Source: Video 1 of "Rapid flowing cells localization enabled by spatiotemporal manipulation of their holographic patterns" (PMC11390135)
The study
The authors record tumour cells (line HT1376, in MEM with 10% serum) pumped at 7 nl/s through a microfluidic channel, using an off-axis digital holographic microscope (532 nm laser, 40x objective, NA 0.65). They test a way of finding each cell's 3D position from the interference fringes, without full holographic reconstruction of every frame.

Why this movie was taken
It accompanies the 3D trajectory diagram of cells flowing along the channel. Left, "Hologram": the label-free camera view; grey level is recorded light intensity, and there is no fluorescent marker. Right, "3D Tracking": a plot of computed cell positions, with tracks in red; axes are x 0-175 µm, y 0-280 µm and z with ticks at -30 and 10 µm. By the stated pixel size, the long side of the hologram corresponds to y (about 280 µm) and the short side to x; z is the optical axis. The full recording was taken at 0.998 ms per frame; which part is shown, and at what playback speed, is not stated. No clock is printed.

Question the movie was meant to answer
What paths do individual cells take in three dimensions as they pass through the imaged part of the channel?

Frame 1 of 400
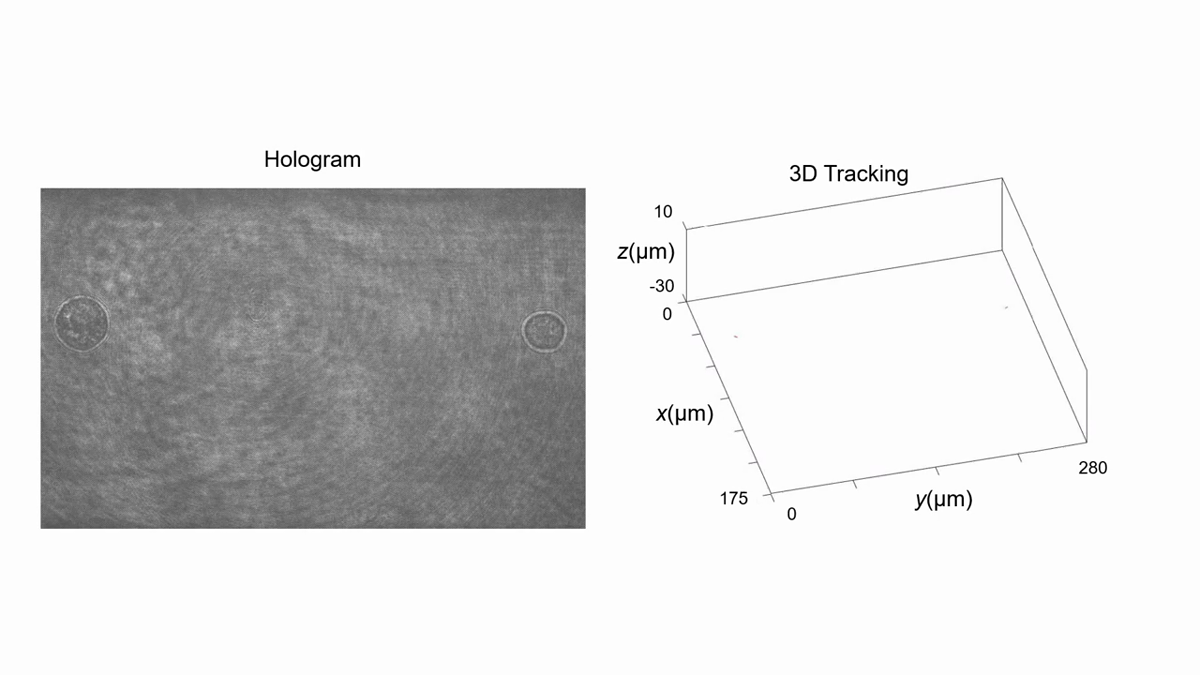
Two HT1376 cells, from a human bladder carcinoma line, are suspended in medium inside the channel. These cells normally grow attached as an epithelium; once detached, the contractile actin cortex typically pulls such cells into near-spheres, and both have nearly circular outlines here. They are roughly 27 and 22 µm across by the stated scale, a difference that could reflect normal size variation or cell-cycle stage, although diffraction at the rim blurs the estimate. Without a label, each cell is visible because its protein-rich cytoplasm and organelles delay and scatter light more than the medium does. The larger cell looks granular inside, probably from organelles and nuclear structure, but focus also affects this texture.

The cells should be carried passively: flow at this scale is expected to be laminar, fastest away from the walls, so a cell's speed depends on where it sits across the width and depth. Sinking of the denser cell and weak lift forces could shift it between streamlines. The experiment asks whether such shifts appear in x, y and z.

At this moment the cells lie near opposite ends of the y range at similar x. Each has only a speck of track, so neither flow direction nor speed can yet be read.

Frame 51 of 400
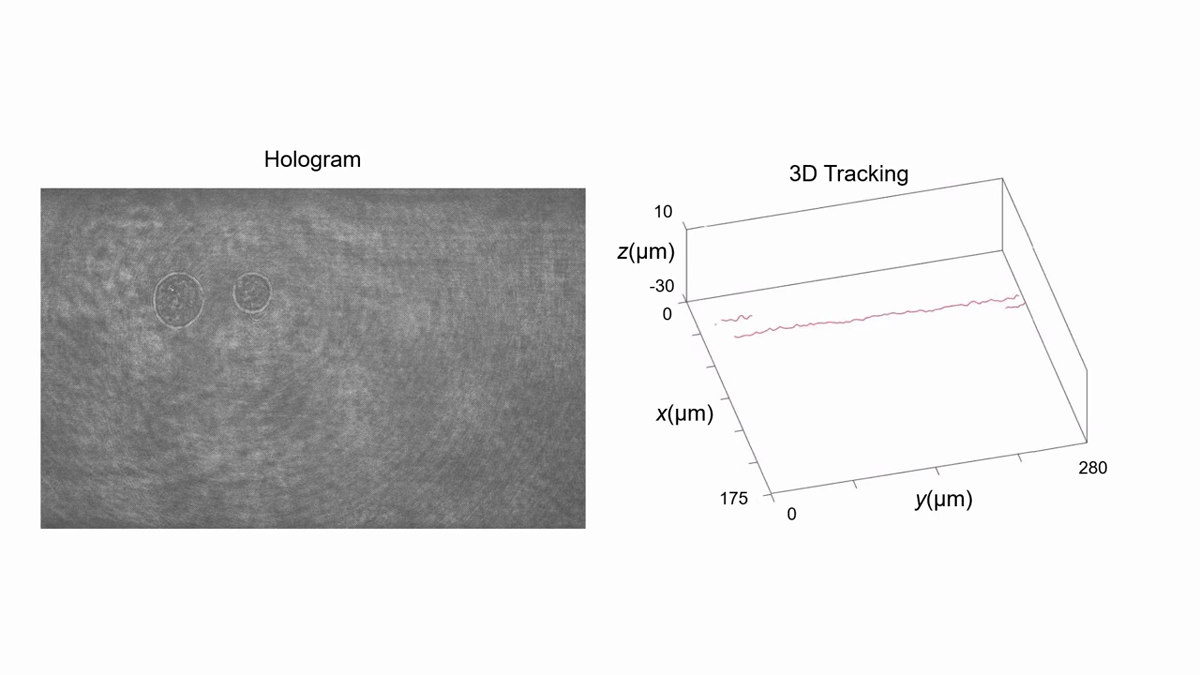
Flow carries the HT1376 cells toward higher y. The smaller original cell leaves first, then the larger one crosses at about 7 µm per movie frame. Its early advance freezes and then jumps, and it vanishes while still partly in view as a second pair appears, so playback is irregular and the movie joins separate stretches of recording. I would not infer acceleration.

The new pair, about 27 and 20 µm wide, stays 37-38 µm apart while advancing nearly 50 µm. Despite their different sizes they probably occupy layers of similar velocity, with no sign of attraction. The larger carries a small knob, probably a bleb or an adhering fragment, on its trailing rim as it enters; the knob then passes onto the cell's face, as it would if the cell were turning in shear.

A faint, out-of-focus body crosses at about 35 µm per frame, six times faster than these cells while sharing the view. Much faster fluid therefore lies at another depth, and the sharp cells probably ride slow fluid near a wall.

The long track is nearly straight. Its zigzags probably reflect localisation error, since Brownian motion is negligible for cells this large. Combining its x in the hologram with the oblique plot puts the cell's centre near z -9 to -11 µm.

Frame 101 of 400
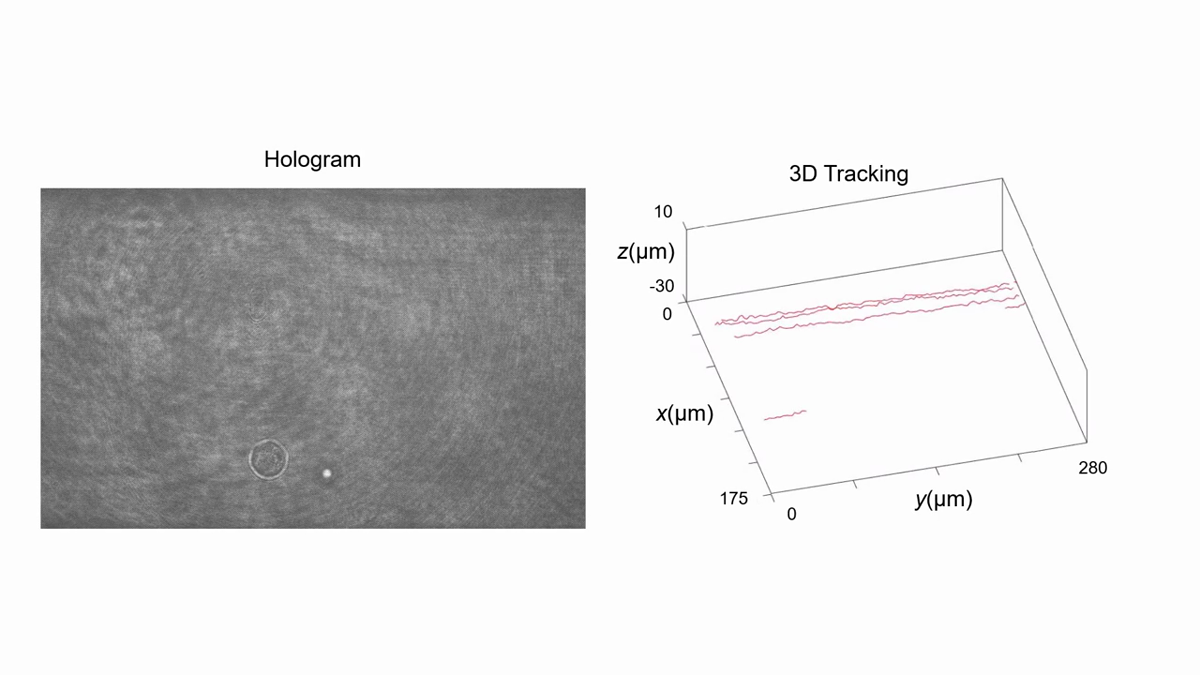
Shear in the flow rolls the second pair of HT1376 cells as it carries them out, at about 6 µm per movie frame with their spacing nearly fixed at 38-39 µm. The knob on the larger cell reports the turning: hidden over the face at first, it emerges at the leading rim, crosses the near side, returns to the trailing rim and passes onto the face again. One full turn takes roughly 175 µm of travel, six to seven cell diameters. The knob is therefore attached to the cell and brought round by rotation, rather than newly growing; a membrane bleb or adhering fragment both fit.

So short a travel per turn is expected for a sphere close to a wall, where shear is strong relative to speed. In other flow chambers, cells near the floor also translate and rotate together (PMC4968475). This strengthens the near-wall reading.

A new stretch of recording then shows a round third-stream cell, about 20 µm wide and roughly 80 µm away in x, travelling at nearly the same speed. Matching speeds at such different x suggest a velocity profile that is blunt across the width, with speed set mainly by depth.

A bright speck a few micrometres wide enters behind this cell and overtakes it at about 29 µm per frame. It comes from upstream in much faster fluid, so it was not shed by the cell.

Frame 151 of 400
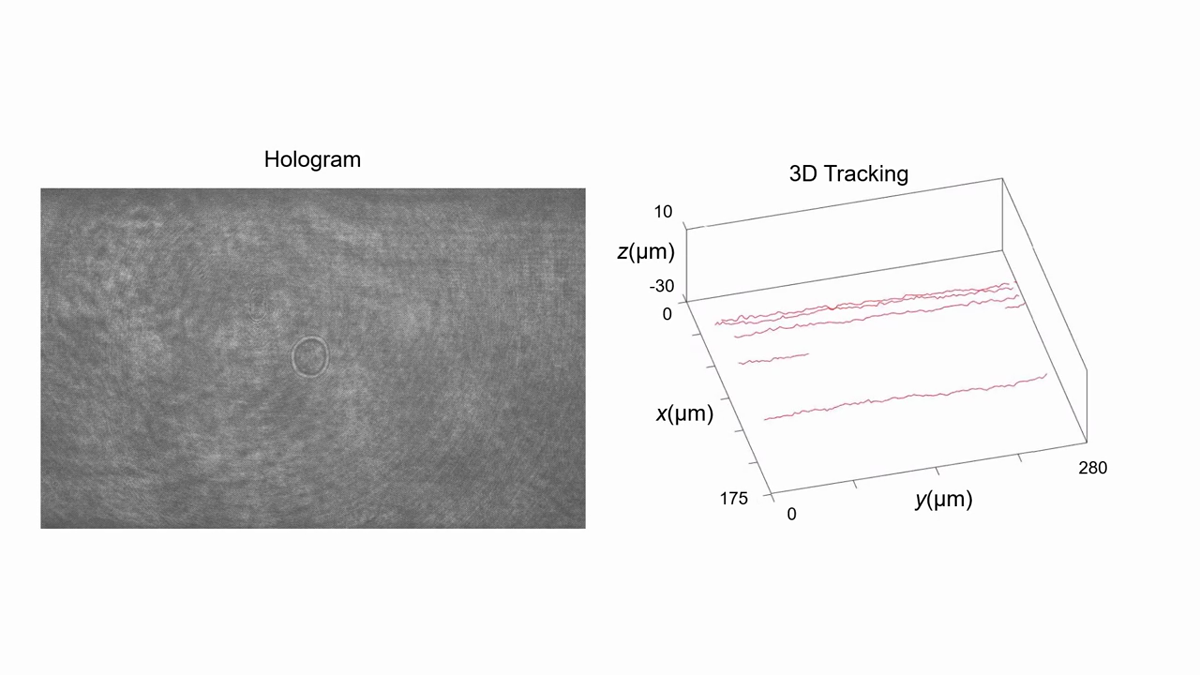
Flow carries the round third-stream HT1376 cell out at about 5.8 µm per movie frame, with only 2-3 µm of drift in x. Its interior pattern fades and then returns after about 150 µm of travel, so much of that change comes from the whole cell rolling once rather than from refocusing alone.

An oval cell enters between the x positions of the earlier streams just as the round one leaves, and travels about 12% slower, near 5.1 µm per frame. The two share the view only briefly, but the recording runs on without a visible break. Velocity varying across x alone would not make the intermediate stream slowest. With x taken from the hologram, the oval cell's young track lies near z -15 µm and the round cell's near -13 µm, so a slightly slower layer closer to the wall is the likelier cause.

The oval cell is about 18 by 21 µm, with its long axis held across the flow. That argues against simple stretching along the stream; an intrinsically uneven cell rolling about its long axis would fit.

The bright particle does not fade in place: it runs ahead at nearly 30 µm per frame and leaves the view within a few frames. Another faint body then crosses at a similar speed. Both rode fast fluid away from the layer of the sharp cells.

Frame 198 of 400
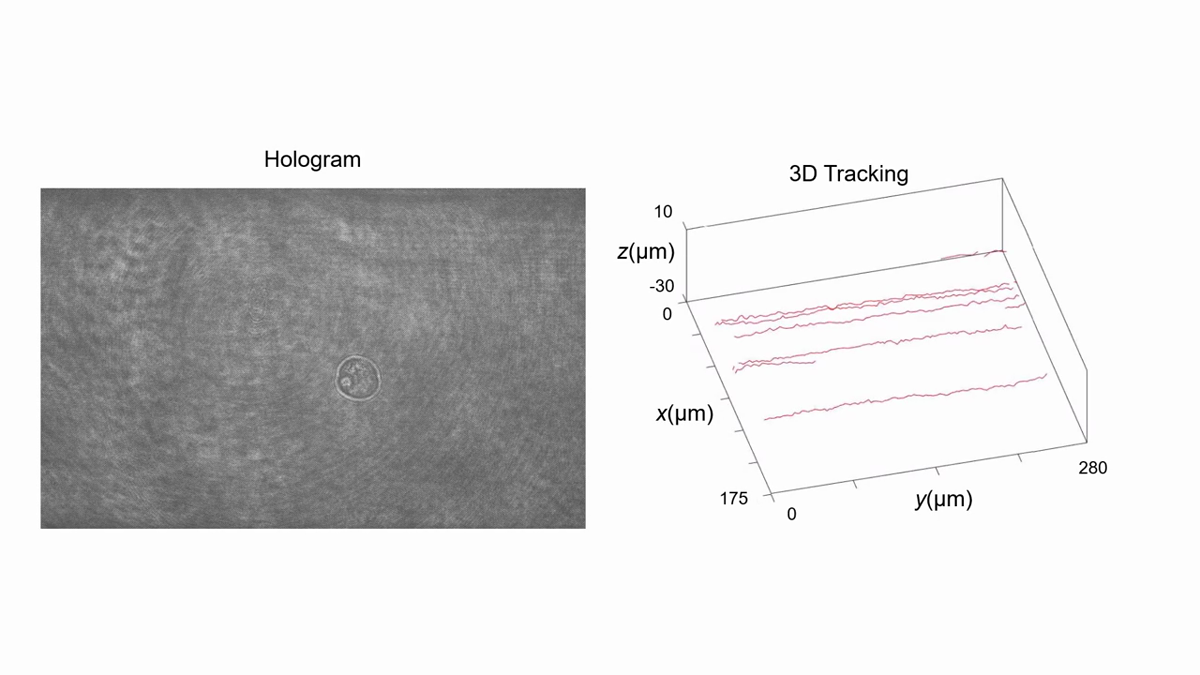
Shear rolls a vacuole-rich HT1376 cell along as flow carries it. The oval cell first travels on at 5.1 µm per movie frame, still broad across the stream, until the recording jumps to a new stretch. There a rounder cell about 23 µm wide advances at about 7.5 µm per frame, only 8-10 µm away in x. Because these are separate stretches, a change in flow or playback could explain part of the difference. Depth could contribute too: with x known, the larger cell's centre lies about 2 µm higher in z than the oval cell's, while their lower surfaces sit at nearly the same z, as if both ride along one wall.

A bright, ring-like inclusion starts at the trailing side, is dim in between, appears at the leading side, and crosses back to the trailing side in sharp view, while the outline stays round. That is one turn in about 20 frames and 150 µm, so rotation of the whole cell, rather than refocusing or internal streaming, moves it. A vacuole or lipid droplet could scatter this way.

A blurred, granular body crosses ahead at about 14 µm per frame, roughly twice the cell's speed in the same frames. The short track near the far edge matches its position and timing, and its x places that track near z +8 to +10 µm, about 20 µm above the cells. Faster travel higher up is what a layered flow from wall to mid-channel would give.

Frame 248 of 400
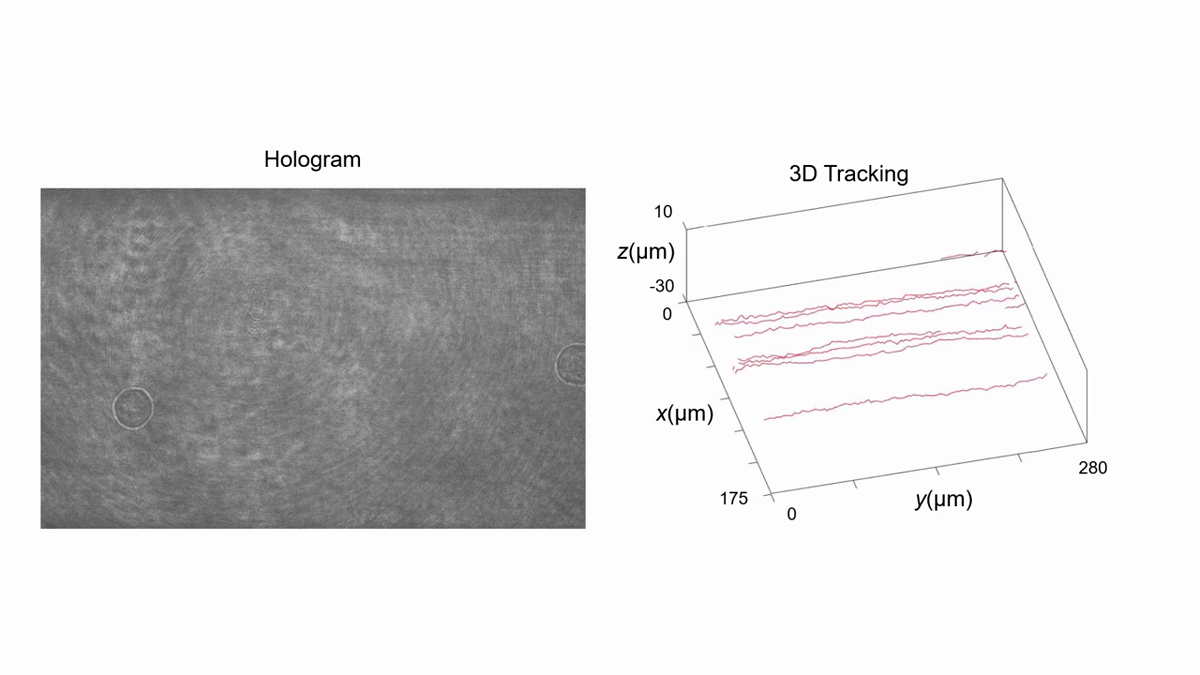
Laminar flow carries two HT1376 cells of different size at visibly different speeds. After the vacuole-rich cell, a new stretch shows a round cell about 23 µm wide crossing at a steady 7.3 µm or so per movie frame. A smaller cell, about 21 µm wide, enters behind it, about 23 µm away in x, and covers about 6.6 µm per frame while both are in view, so their gap widens. Because they share the same frames, neither pumping nor playback can explain the difference. If both ride along the same wall, the larger cell's centre sits about 10% further out, in faster fluid, which is close to the speed difference seen.

The faster cell drifts about 3 µm toward higher x, as the other cells do, so a small tilt between channel and camera is likelier than migration. In z its track rises 2-3 µm and falls back while its speed hardly changes. A real change of layer so close to a wall should alter the speed, so depth-localisation error, perhaps from its uneven interior turning, is more likely.

Its granules change pattern inside a round outline and the pattern returns after about 165 µm of travel. Rolling in shear therefore accounts for much of the change, with no visible deformation.

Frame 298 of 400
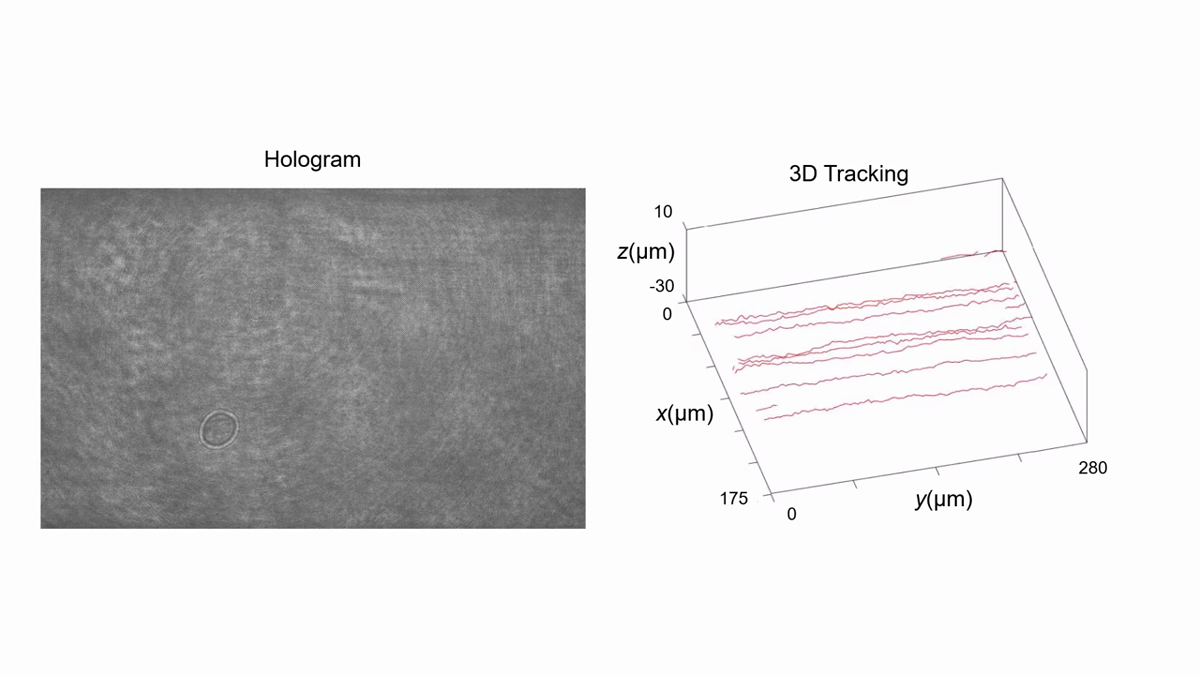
The flow carries the slower round HT1376 cell out of view, and a new stretch of recording brings in an oval one that tumbles. The round cell, about 21 µm wide, crosses at a steady 6.3 µm per movie frame and drifts just under 4 µm toward higher x. Its interior pattern recurs after about 145 µm, so it too rolls roughly once per seven diameters of travel, as expected close to a wall.

The oval cell lies roughly 8-10 µm further in x but advances only about 5.1 µm per frame. The earlier third-stream cell lay further still in x yet moved faster, so x position alone does not set speed. The start of its track lies near z -16 µm, lower than the round cell's -13 µm, so a slower layer next to the wall would fit; as the two belong to separate stretches, a flow or playback change remains possible.

The oval cell is about 17 by 22 µm. Its long axis swings from an oblique tilt, through lying across the flow, to the opposite tilt. Steady deformation by shear would hold one tilt, so an intrinsically elongated cell tumbling almost rigidly explains this better. Its origin, perhaps cell-cycle stage or an unresolved doublet, cannot be read here.

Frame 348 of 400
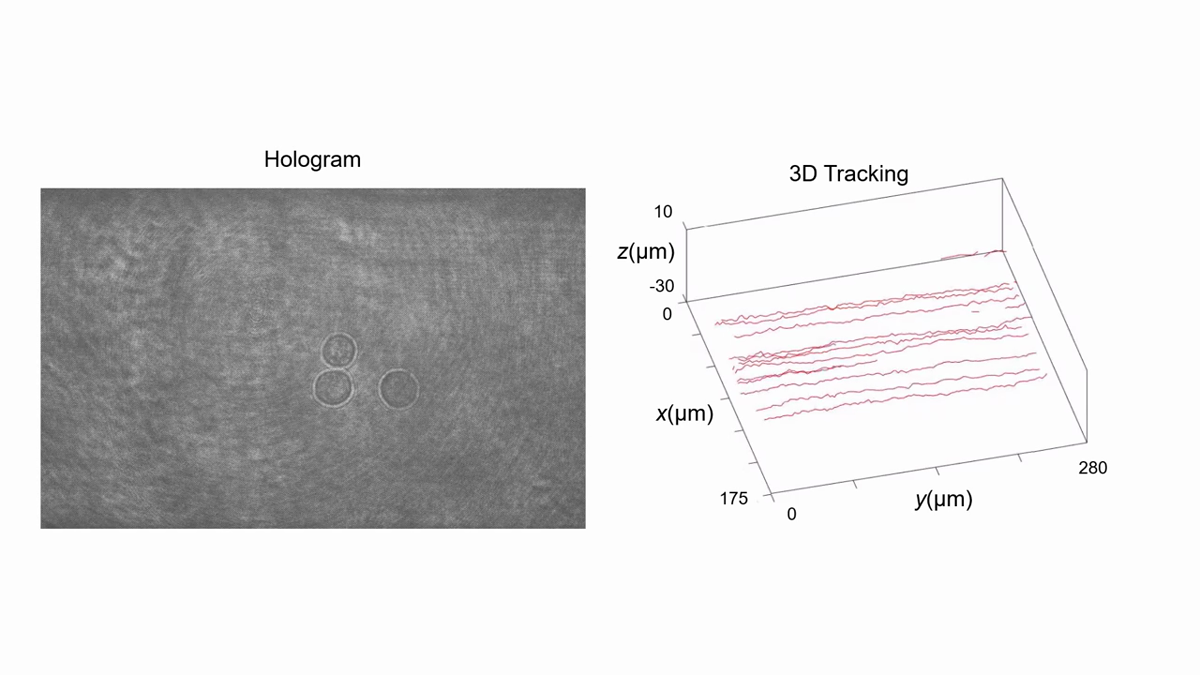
Three round HT1376 cells, each about 19-21 µm wide, now ride the flow together. Before them, the oval cell's advance doubled abruptly, from about 5 to 10.6 µm per movie frame, and stayed there until it left. Its long axis kept swinging from one tilt to the other every 55-65 µm of travel, as before. A move to a faster depth should have lengthened the travel per turn, so faster pumping or a change in playback is the better explanation.

In the new stretch, a strongly fringed, irregular object, perhaps a clump or debris, crosses at low x at about 7 µm per frame, while a small out-of-focus body catches up with it at nearly 30.

Two of the three cells share nearly the same x, yet the leader gains, at 5.6 against 5.3 µm per frame, and their gap widens from about 27 to 34 µm. A small depth difference would explain this; the leader is also slightly larger, so its centre could sit a fraction of a micrometre further from a shared wall.

The third cell lies beside the trailing one, about 19 µm away centre to centre, so their rims appear to touch. They may be a weakly adhering pair, even recent daughters, but the outlines could simply meet in projection.

A blurred, bright-centred body enters behind the trio, passes across it at about 33 µm per frame and is gone. It rode far faster fluid at another depth.

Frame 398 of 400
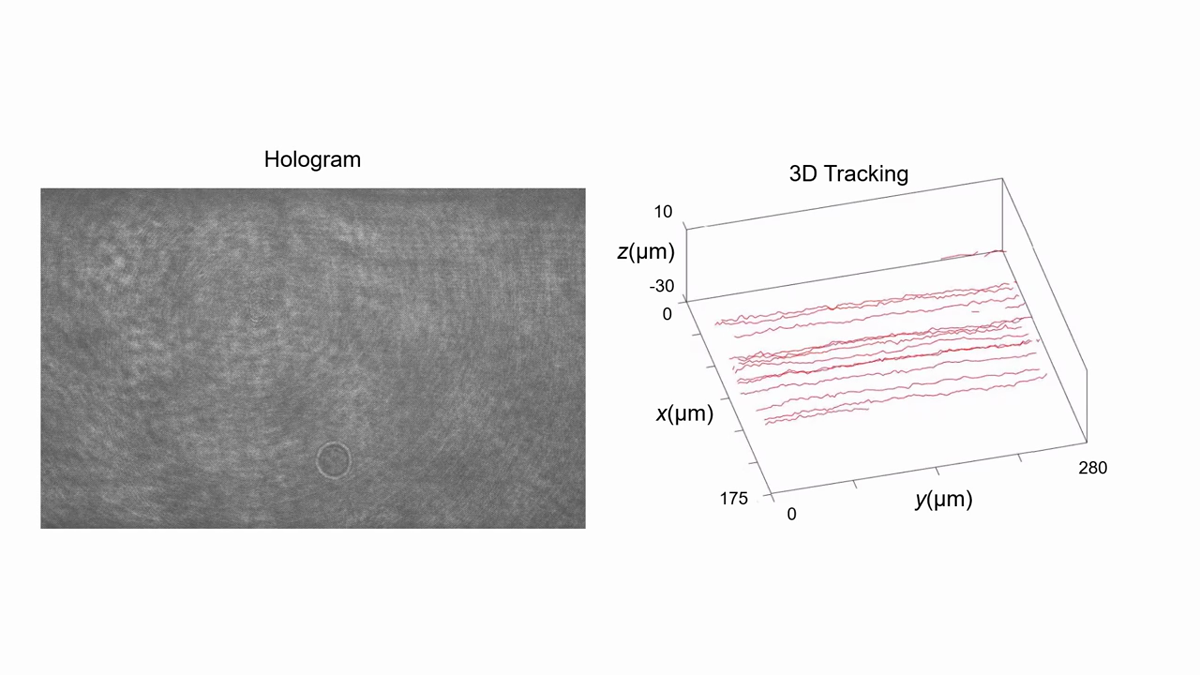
The touching HT1376 cells travel out together at about 5.7 µm per movie frame, staying 19-20 µm apart centre to centre. The smaller one leads by only 3-4 µm along the flow and gains no further. Weak adhesion would fit, but so would two separate cells of similar size in matched layers. The granules of both return to a similar pattern after about 130-135 µm of travel, inside round outlines, so each has rolled about once, or the pair has rolled as a unit.

The leader's gap to the trailing cell levels off, growing only from about 34 to 36 µm before it exits, and their tracks nearly overlap, so any lasting difference in their layers must be small.

A new stretch then shows a round cell about 18 µm wide near the high-x side. It advances steadily at 4.5 µm per frame. It is the smallest cell so far and the slowest, and its centre lies low, near z -15 µm. The earlier third-stream cell, larger and about 2 µm higher at a similar x, was faster. Both facts fit cells riding along one wall, where a small cell stays in slower fluid, though flow or playback may differ between stretches.

Overall, the paths are nearly straight and parallel. Nearly all drift the same way, 2-4 µm toward higher x, which points to a slight channel tilt rather than lateral migration.

